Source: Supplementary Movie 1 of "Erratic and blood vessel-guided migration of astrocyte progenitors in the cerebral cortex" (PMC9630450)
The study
The authors label cells born in the ventricular zone of the embryonic mouse cortex by in utero electroporation, film them, and study how cells of the astrocyte lineage travel and settle in the developing cortex.

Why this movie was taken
It is part of the basic description of how cells arising from the ventricular zone behave. Embryos (no gene disruption) were electroporated at E15 and 250 µm coronal cortical slices were filmed in culture from E17. Green is EGFP in electroporated cells; it marks transfected cells, not one cell type. The main text gives a CAG-EGFP plasmid; the methods list Nestin-Cre with Cre-dependent EGFP and membrane-targeted LynEGFP, so the exact plasmid is unsure. Magenta and blue dots, lines and arrowheads are marks added by the authors to follow chosen cells, not fluorescence. Single panel; confocal projection of about 10 planes (about 50 µm). The clock appears to be h:min, 00:00 to 30:56, about 17 min per frame. No scale bar is visible in the two frames checked; tissue orientation is not labelled.

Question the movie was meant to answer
How do individual labelled cells behave over time, in path, direction, speed and shape?

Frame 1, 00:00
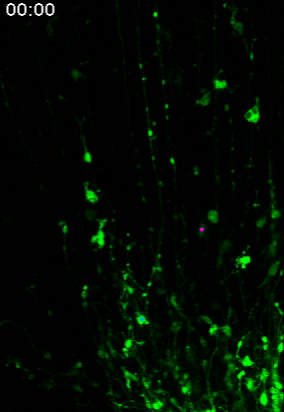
Radial glia in the ventricular zone build the cortex by dividing at the ventricle and sending long fibres toward the pia. Around this age, late-born neurons leave them and typically climb these fibres as bipolar cells, while the progenitors begin shifting to making glia. EGFP, delivered at E15, marks transfected cells and their descendants, so neurons, progenitors and astrocyte-lineage cells can all be labelled by E17. Following individual cells asks whether some travel differently from fibre-guided neurons: by what path, in which direction, how fast and with what shape.

At the start, labelled cells are crowded and tangled at one end of the field, probably nearer the germinal zones, and thin out toward the other, presumably the pial side. Long, parallel, beaded processes span the sparse region; they are most likely radial fibres, though some could be axons. One cell there has a slender process pointing away from the crowd, as a radially migrating neuron would, whereas others are compact or have several short processes. A bright cell ringed by small fragments may be blebbing or dying. The authors have marked one faint cell in the sparser tissue and a bright, short-processed cell at the edge of the crowded zone. Shape alone cannot identify either one, and movement is still to be seen.

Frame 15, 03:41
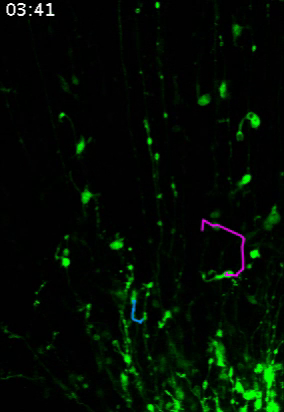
The faint marked cell is not migrating like a fibre-guided neuron. It edges toward the presumed pia, runs across the radial fibres, turns back toward the crowded zone by 02:16, then turns sideways again, ending elongated with a long process pointing along its new heading. The fibres largely hold their place, so slice drift cannot explain these turns. Repeated extension and retraction of leading processes probably steers it; an unlabelled substrate such as a vessel could also guide parts of the route.

The second marked cell hardly moves for about an hour, shifts sideways, then advances a short way along the fibres, covering roughly a third of the first cell's path. Labelled cells therefore differ in mobility, but wandering alone does not prove astrocyte lineage.

The fragment-ringed cell breaks into scattered debris by 01:42, supporting death. The wandering cell later reaches those remains, but uptake is not evident.

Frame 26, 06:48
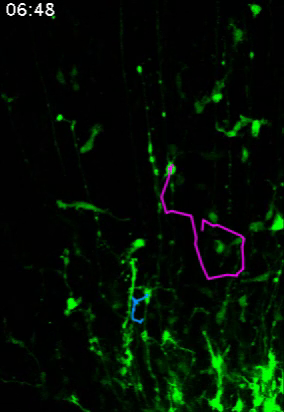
The wandering cell now commits more to the presumed pia, in bouts. It first follows the sideways process it held at 03:41, its soma reaching the far end by 03:58, so that process did pull it. It then turns piaward, passes its starting region by 05:06 and cuts across the fibres. Between 05:23 and 05:40 it pauses, rounded, beside a beaded radial process. By 06:14 it has elongated behind a short forked piaward process, and by 06:48 it has advanced alongside that beaded process and compacted again. This fits cycles of probing, polarising and soma advance; contact with the process may redirect it, but no attachment is resolved, and no division is seen.

The second marked cell stays nearly still until about 06:14, then shifts slightly sideways. An unmarked cell stretches across the fibres with little soma displacement, so reorienting is not unique to the wanderer.

One radial process appears to retract: its bulb-like end moves toward the crowded zone, fastest after 05:40, with no visible fibre beyond it. A travelling varicosity remains possible.

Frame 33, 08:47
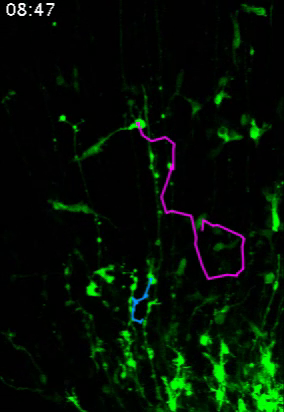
The wandering cell keeps moving by repolarising rather than following one radial fibre. It pauses until 07:05, advances piaward, then crosses sideways to the beaded process by 08:13. There it spreads several fine processes, as if sampling directions, and moves on slowly. By 08:47 a process seems to bridge it and an elongated neighbour; touching in this projection is not proof of contact. The bulb-like ending kept receding toward the crowd until at least 07:39, favouring retraction, before the wanderer reached that area.

The second marked cell stays put through 07:39, then steps piaward along a fibre by 08:13 and pauses again.

A faint cell inside the wanderer's earlier loop rounds at 07:05 and looks paired by 07:39. The second profile was already approaching from beside it at 07:05, and a single body remains at 07:56, so two overlapping cells are likelier than a division.

Near the crowded zone, a compact bright cell slides onto the tip of a bright process by 07:05, and a neighbour reaches toward it by 07:39. The compact cell then leaves the process sideways and lies against this neighbour. Two bodies are distinguishable by 08:47, so abutting cells fit better than fusion or uptake. The process they leave is beaded and may be degenerating.

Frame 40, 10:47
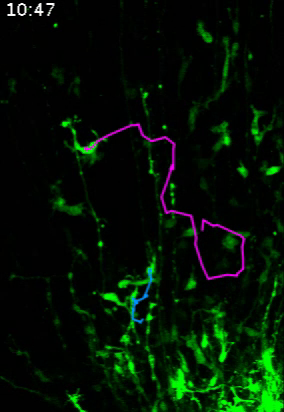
The wandering cell makes its next move as a burst along the process that bridged it to its neighbour. It barely advances until 09:21, then has crossed nearly the whole gap by 09:56, heading sideways and slightly away from the presumed pia. The bridge therefore probably served as a leading process that pulled the soma forward, though the neighbour's process could have been the track. From 10:13 it stalls as a crescent against another radial process, with a branch reaching piaward beside it. The dimmer neighbour still lies partly beneath it, so proximity has not visibly repelled or merged the two cells.

The second marked cell only creeps piaward. Nearby, two bright cells repeatedly reshape: they elongate by 09:56, swing across the fibres, and shift toward the marked cell by 10:47. Reorientation across the scaffold is thus shared by several labelled cells, but their relationship and lineage remain unknown. The other elongated cell mainly shortens in place, showing that shape change need not produce travel.

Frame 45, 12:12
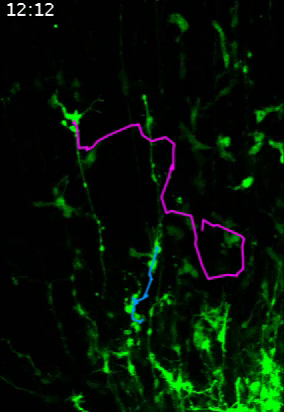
The wandering cell turns again, and this time the route is set by a branch it already had: the piaward process it extended while stalled becomes its leading process. The soma barely shifts until 11:21, then swings piaward and advances fastest by 11:38, slowing by 12:12 as it opens several branched processes, probably sampling new directions. The dim neighbour stays behind, confirming two separate cells. The move follows the line of the adjacent radial process, so local fibre guidance is possible within an otherwise non-radial path.

The second marked cell remains near its fibre until 11:21, then climbs piaward in a narrow, aligned shape, more like fibre-guided migration. It does not climb alone: one of the two bright cells aligns beside it by 11:04, rises with it, and by 12:12 reaches a process sideways off the fibre. The other stays behind and rounds by 11:38 amid small fragments, suggesting blebbing or death.

Closer to the crowded zone, a beaded process grows an oblique, forked tip. A multipolar cell on the wanderer's far side sprouts branches without travelling.

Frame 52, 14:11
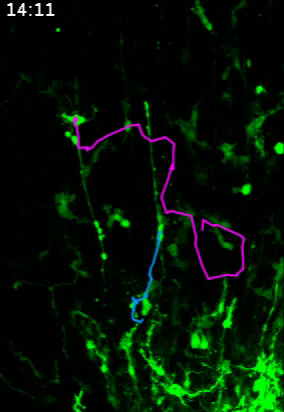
The wandering cell has switched from travelling to probing. Its soma stays at the site it reached by 12:12, while its branches keep remodelling: the forked piaward arbor gives way to short sideways processes by 13:20, and by 14:11 the cell is more compact. Without a dominant leading process, traction is probably not sustained in any one direction. This could be another pause, so it does not show settling or differentiation.

The second marked cell creeps piaward along its fibre, staying narrow and aligned. From beside it, an unmarked cell leaves the fibre by 12:46, reshapes repeatedly, and ends well to the side and slightly piaward. Neighbouring cells can thus follow different migration modes in the same tissue, probably reflecting different adhesion or polarity.

Nearer the crowded zone, overlapping elongated cells separate, one extending piaward. Two compact bodies resolve beside them, but division is not clear. A compact cell persists where fragments suggested death, weakening that reading.

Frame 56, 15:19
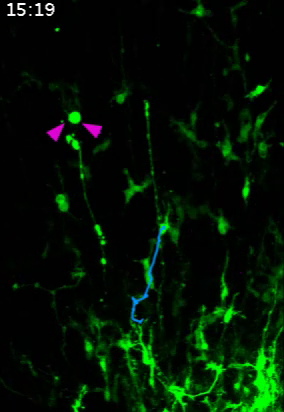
The wandering cell has stopped migrating and appears to be entering mitosis. It loses its short branches from 14:28, is mostly round by 14:45, and is a smooth, bright sphere by 15:19, still where it stalled. Cells typically round up this way as adhesions are released and the actin cortex stiffens around the assembling spindle. The last pause was therefore probably preparation for division rather than more sampling of directions. The authors' paired arrowheads suggest that two daughters will follow, but no cleavage is visible yet, and rounding before death remains possible.

The second marked cell slows on its fibre and opens short processes. Behind it, the compact cell I had suspected of dying grows a forked piaward process by 14:45 and climbs the same route by 15:19, so it is alive. The cell that left this fibre turns piaward and partly back toward it, then becomes branched. A distant multipolar cell compacts into a two-lobed profile by 15:19; division there is unresolved.

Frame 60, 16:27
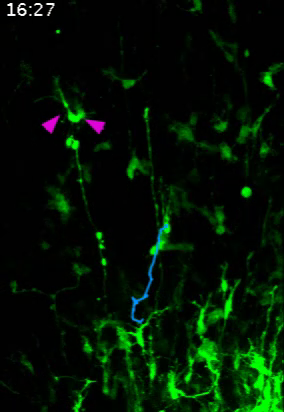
The wandering cell has probably divided, and its daughters are rebuilding processes before they have clearly parted. The sphere becomes uneven by 15:36, sprouts fine branches by 15:53 and widens by 16:10. At 16:27 it is a joined two-lobed profile with a long piaward process on one side and short branches elsewhere, while the authors' arrowheads have spread apart. Regrowing processes argue against death. Cleavage itself is not resolved, but a migrating progenitor dividing far from the ventricle is now the best reading; its lineage is still unproven.

The second marked cell holds its position and extends piaward branches, while its follower climbs close behind.

Nearer the crowded zone, a multipolar cell loses its side branches by 15:53 and becomes a narrow cell pointing piaward, then advances; a neighbour polarises similarly. This resembles the multipolar-to-bipolar switch of migrating neurons. Below them, the end of a long curved process from a deeper multipolar cell swells into a broad mass by 16:10 and turns ragged and branched by 16:27. A growing tip, a moving soma or an overlapping cell could explain it. The distant two-lobed cell becomes branched without separating, weakening the case for division there.

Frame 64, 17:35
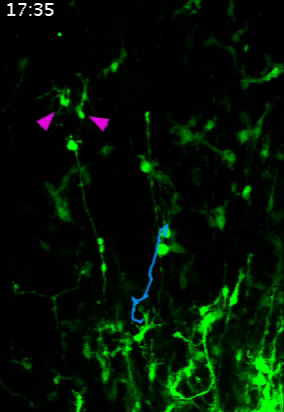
The wandering cell has completed its division, settling what was unresolved at 16:27. The daughters still join at their bases in a V at 16:44, are separate bodies by 17:01 and move farther apart by 17:35. Both already carry piaward processes: one has a tuft of short branches, the other a longer, narrower process. This shows that a wandering cell can divide far from the ventricle, though different daughter shapes do not yet imply different fates.

The second marked cell stays put while its follower pulls in its processes and becomes a bright sphere by 17:35. That could be mitotic entry, a migratory pause or early death. The cell that had left this track at 12:46 has reached the next fibre and is compacting there from 17:01.

Nearer the crowded zone, the bright mass on the curved process surges piaward, fastest around 17:01–17:18. The process already ran back to a deeper multipolar cell, so the mass lengthens it rather than drawing out a new one. It could be a soma moving through the process or a growing tip overlapping another cell. The previously polarised cell ahead of it turns compact and sprouts side branches, so its multipolar-to-bipolar switch was reversible. Higher up, a dim branched cell shifts piaward and sideways, then pauses by 17:18.

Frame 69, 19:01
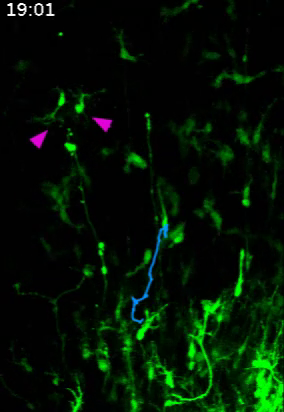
The two daughters have begun exploring, but they are not yet travelling. Their somata stay close to their birthplace while the branches turn over. By 18:43 one has swapped its tuft for a long process slanting sideways and back from the presumed pia, and its sister fans short branches piaward. Their polarity is therefore being set anew, and either could lead off in a different direction. Below them, the tip of the beaded radial process sheds small beads.

Mitosis now best explains the follower's rounding. The sphere broadens across the fibres by 17:52, is two bodies by 18:09, and these part by 18:43. By 19:01 one is elongated, with a process toward the crowded zone, although an overlapping dim cell obscures its partner. The second marked cell narrows again behind a longer piaward process.

The compact cell on the next fibre probably divides too. It is a smooth bright ball by 17:52, oval at 18:09, stretched across the fibre at 18:26 and resolved into two bodies at 18:43. They overlap again at 19:01 as they shift off to the side, so the division is not yet certain. Near the crowded zone, a bipolar cell extends its leading process further than its soma advances, consistent with two-step migration. Higher up, the dim branched cell resumes its slow piaward drift.

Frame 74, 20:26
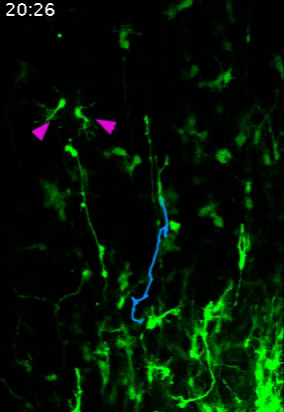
The two daughters are still choosing a direction, and one has nearly reversed its polarity. The daughter with the long sideways process shortens and thickens it, while its sister withdraws its piaward fan, sends out a thin process sloping toward the crowded zone by 19:52, and ends with that side branched. Neither soma moves far, so inherited polarity does not yet fix a route.

The second marked cell leaves its pause, stepping fastest from 19:18 to 19:35 and then climbing steadily behind a forked leading process. A compact cell from the divided follower stays behind, so moving along the same fibre does not make cells travel together. Off the next fibre, the products of the other probable division separate into two bodies by 19:52, supporting it.

Near the crowded zone, the bipolar cell's soma catches up with its leading process, quickest before 19:35, supporting the two-step reading; cytoskeletal pulling on the nucleus probably drives this. It trails a thin beaded process as its leading end splits. The multipolar cell beside the track's origin instead withdraws and re-extends a sideways branch with little soma movement.

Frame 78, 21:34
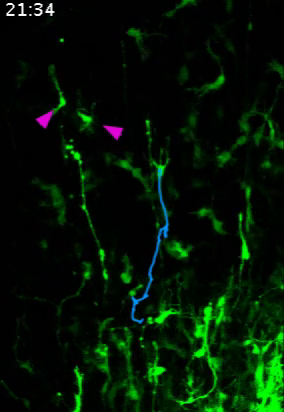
The daughters are now diverging: one has committed a dominant process toward the presumed pia, while its sister has gathered itself in. The first gives up its sideways arm and grows a thin piaward process from 21:00, which is long by 21:34 though its soma has barely moved. This looks like a candidate leading process, but traction is not yet visible. The sister draws its body into its former sloping branch and becomes compact and short-branched. Below them, the tip of a beaded radial process breaks into fragments, probably local degeneration.

The second marked cell climbs until about 21:17, then stalls and spreads several short piaward branches. The compact cell left behind moves the opposite way, toward the crowded zone and off the fibre.

The multipolar cell near the track's origin now moves its soma modestly along its sideways branch. That branch reaches toward bright neighbours by 21:00, then retracts to a fine thread, leaving beads behind its soma. The bipolar cell resolves its split leading end into one narrow process but advances little.

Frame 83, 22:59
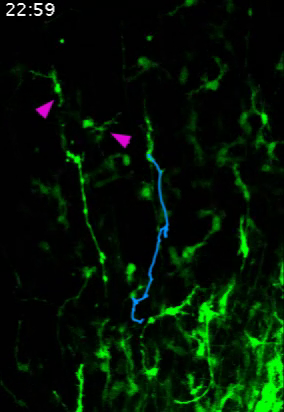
Both daughters are now turning polarity into different routes. The first pulls its soma a short way into the piaward process it built earlier, supplying the traction missing at 21:34, and the tip branches sideways by 22:25. Its sister stays almost in place but grows a curved process on the side away from it, long and branched by 22:59. They may be dispersing, though cause and fate remain open.

The second marked cell ends its stall by selecting one branch: the others are mostly gone by 22:08, and the soma then steps obliquely onto the line of the remaining beaded process, fastest between 22:25 and 22:42. This suggests its climb can shift between tracks.

The multipolar cell near the track's origin replaces paired branches with a thick oblique process and edges after it, trailing beads. The compact cell left off the fibre resolves into two bodies of unequal brightness, more likely overlapping cells than division; the brighter extends piaward.

The fragmented radial process keeps its shaft, and its tip condenses, so degeneration is not spreading.

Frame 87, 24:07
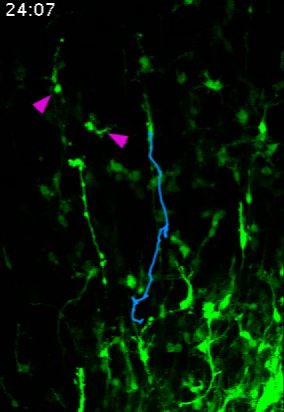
The first daughter has reversed its turn without travelling. It withdraws the sideways branch by 23:50 and regrows a thin piaward process that is long by 24:07, while its soma stays put. Traction thus did not follow the sideways branch, and piaward polarity is being re-established. Its sister keeps her position and shortens and thickens her branched arm. Their separation has not grown, so dispersal remains tentative.

The second marked cell climbs in two steps, by 23:16 and again by 24:07, staying narrow behind its piaward process.

The multipolar cell near the track's origin turns its route by bending growth piaward: a side branch becomes a forked leading process from 23:33, and the soma follows, fastest until 23:50. Below it, a hooked cell withdraws one limb and pulls its soma piaward into the other. That limb met the beaded thread I assigned to the multipolar cell, so some of those beads may belong to this one.

Deeper in the crowd, a curved process sprouts branches and a neighbouring bright cell becomes compact.

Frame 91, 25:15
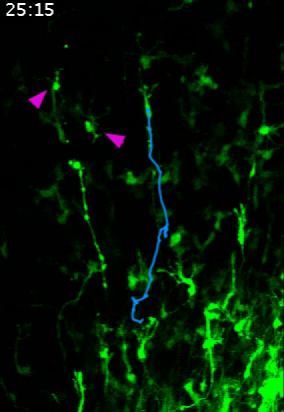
The second marked cell repeats the two-step climb: its leading process lengthens by 24:24, then the soma lags until 24:58 and jumps piaward by 25:15 as the tip forks. Cytoskeletal pulling on the nucleus probably drives the jump, while the fork may sample the next path.

The first daughter loses the piaward process she had rebuilt, leaving a bead where its tip had been, with little soma movement. That process did not produce traction, so 24:07 was not commitment to a piaward route. Her sister replaces the thick arm with several short branches by 25:15. Both remain near their earlier positions; dispersal is stalled.

The multipolar cell near the track's origin pulls its soma piaward until 24:58, then stops as its leading end splays into branches, one reaching sideways. Its beaded trailing thread persists.

Deep in the crowd, a branched cell gives way to two abutting spheres at 24:58, possibly a division, although overlap prevents tracing both bodies afterward.

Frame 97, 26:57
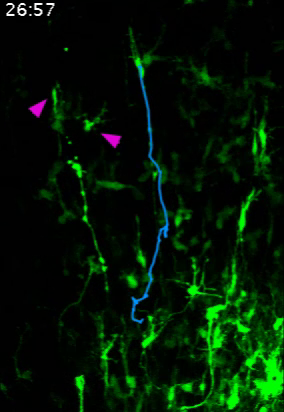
The second marked cell shifts from jumping to a near-steady climb. Its forked tip is replaced by one long piaward process by 25:49; the soma then follows at a fairly even pace through 26:57, drawing level with a dim, side-branched cell. Probably one adhesive leading process now bears most of the traction.

The multipolar cell near the track's origin instead pauses and becomes more stellate. It stretches sideways at 26:23, then radiates processes piaward and to both sides, while its soma barely moves; this may be sampling rather than settling. Its trailing thread still runs toward the hooked cell, which edges piaward along that line.

The first daughter stays compact until 26:06, then elongates along the radial axis and slips slightly back from the pia. Her sister stays put, rebuilding branches obliquely piaward.

A dim round cell stretches across the fibres between 26:23 and 26:40. Nearby, the beaded radial process sheds new beads at its tip from 26:06, so its degeneration, which I thought contained, probably continues.

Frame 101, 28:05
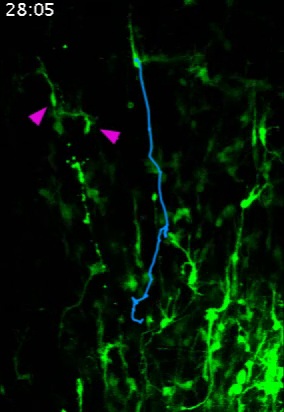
The multipolar cell near the track's origin ends its pause by repolarising: its piaward branch thickens from 27:14 and bends obliquely while the side branches dwindle. The soma then elongates and moves into it, visibly by 27:48, leaving a short rear tuft. The stellate phase was therefore sampling rather than settling. The hooked cell follows obliquely along the thread between them and fans out branches by 27:48.

The second marked cell has nearly stopped beside the dim cell, keeping its piaward process. On a fibre farther over, a bipolar cell's soma climbs into a compact, forked front by 28:05, drawing out a thin trailing process.

The first daughter regrows a piaward process from 27:31, long and branched by 28:05, with no soma advance. Her sister trades her oblique branches for a sideways one that reaches the first daughter's neighbourhood; contact is unproven.

The beaded radial process breaks into separate fragments along its shaft, so my 22:59 view that degeneration was not spreading no longer holds. The dim stretched cell shortens and shifts toward it, but uptake is not evident.

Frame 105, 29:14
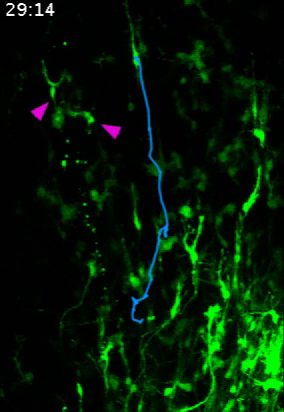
The multipolar cell near the track's origin changes course by choosing among its branches. Its soma advances into the branch point by 28:40 while two more upright branches grow; the oblique process then thins, and by 29:14 only the upright fork remains prominent, with a beaded process behind. The oblique branch favoured at 28:05 was thus only a brief leading process. The hooked cell prunes its fan to one thick piaward process by 28:40, then moves its soma into it, probably as traction concentrates there.

A neighbour loses its curved link to a bright mass by 28:23 and remodels its piaward branches with little travel. The farther bipolar cell resolves its fork into one process without advancing.

The second marked cell still waits, its leading process longer, while the dim cell withdraws its sideways arm. The first daughter edges piaward and forks; her sister retracts her sideways process by 28:57, then rebuilds it. Neither commits.

The degenerating fibre dwindles to tiny beads, suggesting fragment clearance or loss of EGFP; uptake is unresolved.

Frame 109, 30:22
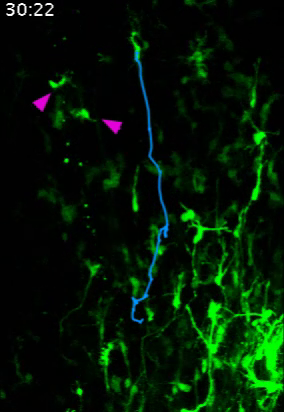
The multipolar cell near the track's origin makes another saccadic step: it lets one arm of its upright fork wither by 29:31, then pulls its soma into the other. By 30:22 the soma sits compactly under a new branch point, trailing beads, while a long sideways branch reaches toward the next fibre. Its next turn is undecided. The hooked cell barely advances.

Both daughters finally move, by short steps. The first draws her soma into her fork by 29:31, then loses the long piaward arm and becomes a short-branched crescent. Her sister pulls her body into the sideways arm, leaving a thin process behind, so the pair draws slightly closer; this weakens my dispersal reading.

The second marked cell edges piaward as its long leading process gives way to a short, curled, branched one by 30:22, perhaps preparing to stop or redirect.

The farther bipolar cell climbs slowly toward a compact cell, which sprouts side branches. Deeper, a bright cell extends an oblique process from 29:48.

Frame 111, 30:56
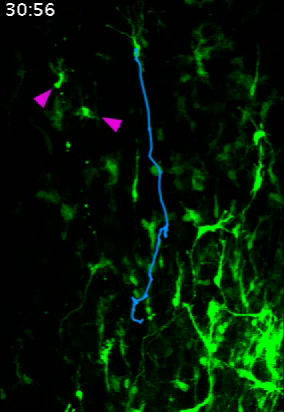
The second marked cell now spreads its leading end into an arbor instead of climbing. Its curled process becomes an upright tuft by 30:39, then a fan with one long sideways branch by 30:56, while the soma barely moves. In other work, neurons nearing the top of the cortical plate pause and anchor the leading process in the marginal zone before a last rapid soma advance (PMC7644909). An arbor here could mark such an arrival, which would fit the largely piaward path, but no last advance is seen, the layer is unlabelled, and the cell has branched and resumed climbing before.

The multipolar cell near the track's origin settles its turn sideways: the branch toward the next fibre thickens and forks from 30:39, and its body stretches into it by 30:56, still trailing beads. The hooked cell merges its piaward branches into one thick process without advancing.

The first daughter swings from a crescent to a radial, branched shape; her sister stays compact. Neither settles. The movie thus ends with one mostly radial climber and one wanderer that turned, divided and left restless daughters. Those behaviours suggest different migration programmes, but movement alone cannot assign lineage.

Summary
Migrating cells in the cortex extend processes, keep one as the leading process, and pull the soma into it. Radial fibres provide one available track. From 00:00 to 12:12 the wandering cell changed leading processes repeatedly, looping, crossing fibres and gaining ground toward the presumed pia in bursts. It then stalled, rounded (14:45–15:19) and divided, its daughters being separate by 17:01. For the next 14 hours the daughters remodelled processes but travelled little; the gap between them widened until about 26:00, then partly closed.

The second marked cell barely moved until about 11:21, then mostly climbed along fibre lines. From about 19:18 it alternated pauses with jumps of the soma behind a lengthening process, then climbed more steadily (25:49–26:57). By 30:56 it had opened an arbor high in the field.

Its follower on the same fibre rounded and divided (17:35–18:09). A cell that had briefly climbed beside it and left probably divided too, on the next fibre (17:52–18:43). A bright multipolar cell repeatedly chose and discarded branches. One radial process shed beads from its tip from about 18:00, fragmented more from 21:34, broke along its shaft by 28:05 and had mostly disappeared by the end.

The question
The movie answers this partly. It clearly shows two migration patterns. By 12:12 the wanderer's drawn track is about four and a half times as long as the second cell's, but its net displacement is only about 40% of its path. The second cell's complete track at 30:56 is about 85% straight, and its average speed is a little over a quarter of the wanderer's. Shape follows behaviour: branched when probing, elongated when advancing, round at division.

Absolute speeds are unavailable without a scale, and motion in depth is lost. EGFP does not identify lineage, so the wanderer is consistent with a migrating astrocyte progenitor and the climber with a neuron, but neither is proven. Intermediate progenitors of neurons also migrate as multipolar cells and divide (PMC7644909), so division alone does not make the wanderer glial.

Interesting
1. The wanderer's daughters stayed near their birthplace from 17:01 to 30:56. Division may end long-range migration and begin local settling. The low displacement is clear, but its meaning is uncertain from one pair. Longer imaging of many pairs, followed by staining for Olig2, Sox9 and neuronal markers, would test it.

2. A cell climbed behind the second marked cell by 15:19, was round at 17:35 and gave two bodies by 18:09. Another that had climbed beside it at 11:04–12:12 went round at 17:52 and gave two bodies by 18:43, clearly parted by 19:52. Movement along a fibre may therefore not be restricted to postmitotic neurons. I am fairly confident of the first division and less so of the second, because neighbouring cells overlap. A nuclear or cell-cycle reporter with later marker staining would test this.

3. A beaded radial process shed beads from about 18:00, fragmented from 21:34 and dwindled by 29:14. It could reflect scaffold remodelling, slice damage or phototoxicity. Fragmentation is clear; the cause is not, and the process could be an axon. Comparing lower-light imaging with uncultured tissue, and labelling radial glia and microglia, would separate these explanations.

